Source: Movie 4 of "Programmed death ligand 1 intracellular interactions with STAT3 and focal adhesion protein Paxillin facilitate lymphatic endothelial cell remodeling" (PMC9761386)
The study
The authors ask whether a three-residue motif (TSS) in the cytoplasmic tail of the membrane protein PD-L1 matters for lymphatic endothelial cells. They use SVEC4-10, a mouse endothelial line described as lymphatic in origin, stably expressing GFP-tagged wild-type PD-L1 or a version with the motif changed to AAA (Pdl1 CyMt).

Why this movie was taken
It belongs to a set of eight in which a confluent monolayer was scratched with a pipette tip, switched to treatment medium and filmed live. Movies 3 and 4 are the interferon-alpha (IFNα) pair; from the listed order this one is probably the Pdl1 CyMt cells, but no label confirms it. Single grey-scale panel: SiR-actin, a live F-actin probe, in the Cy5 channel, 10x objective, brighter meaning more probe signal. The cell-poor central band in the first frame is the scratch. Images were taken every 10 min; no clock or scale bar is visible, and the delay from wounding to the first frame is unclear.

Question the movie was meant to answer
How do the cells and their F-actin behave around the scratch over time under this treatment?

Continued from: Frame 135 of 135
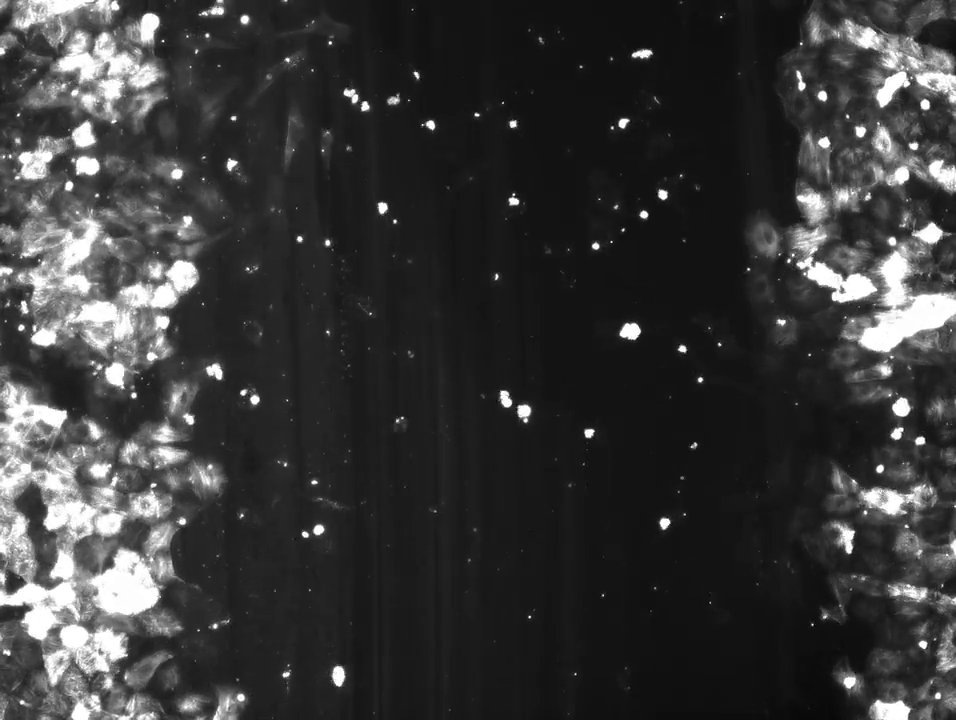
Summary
Lymphatic endothelial cells form a sheet coupled by junctions and anchored to matrix. In other endothelia, a wound prompts edge cells to polarise, extend actin-driven lamellipodia and pull followers forward. Here, under IFNα, the cells remodelled F-actin and divided but hardly closed the gap: over about 18 h the distance between the main fronts fell by only about 5%. Initially both fronts carried variously oriented stress fibres and stretches of smooth actin-rich margin, and the sheet behind one front already had openings. An edge cell became two-lobed in the first hour; by 3.5 h the pair shared a concave actin arc, suggesting tension, which filled in by about 8 h. From about 6 h onward, and most clearly around 10 h, several cells lost their stress fibres, rounded for about an hour, split in two and flattened again, refilling the margin. A few cells instead contracted without dividing. Faint cells ahead of one front repeatedly lengthened and shortened without crossing. By the end some edge cells had bulged modestly inward, but most of the gap remained. Survival, division and force generation evidently persisted; coordinated, lasting polarity did not.

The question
The movie answers the descriptive question partly. Cells around the scratch remodel stress fibres, edge arcs and protrusions and divide in place, yet advance only locally. Frames 1, 27 and 135 show the persistent gap; frames 27 and 113 show concave edges, each spanning a probable sister pair; frames 62, 73, 79 and 92 show rounding, cleavage and respreading of edge cells; frame 135 shows limited bulging. About one file frame in five repeats the previous one, so the 135 frames hold 109 images, or 18 h at 10 min. Low magnification and very intense signal in some cells hide fine actin structure, and adhesions, junctions, DNA and death are unmarked. In the other movie of the IFNα pair (Movie 3) the gap narrows by roughly 12–15% in the same time, but from a narrower wound. One field each, with genotype unconfirmed, cannot show whether the motif causes poor closure; that needs replicates and untreated controls of both genotypes.

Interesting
1. Isolated spindles at about 10 h and later lie roughly parallel to the scratch. Scored plastic or stripped matrix may guide them along the wound and hinder crossing. Confidence is low to moderate. Compare scratches with removable-barrier gaps, and recoat the wound with fibronectin.

2. The sheet's signal above background rises by nearly half during the movie while the empty gap stays constant, so the probe probably keeps loading. Jasplakinolide-based probes can alter actin turnover (PMC12684325), so heavy loading might slow migration, although cells still complete cleavage. Confidence is low. Titrate the probe, measure closure without it, and compare with LifeAct.

3. Edge cells divide without the sheet advancing, and sister pairs twice form concave, actin-lined edges. Division may interrupt traction when a leader cell rounds, and the daughters may respread under shared tension instead of polarising. I am confident of the clearest divisions, less so of this link. Label DNA and myosin, block mitosis briefly and measure closure, cut the arcs with a laser, and include a caspase reporter to separate division from death.

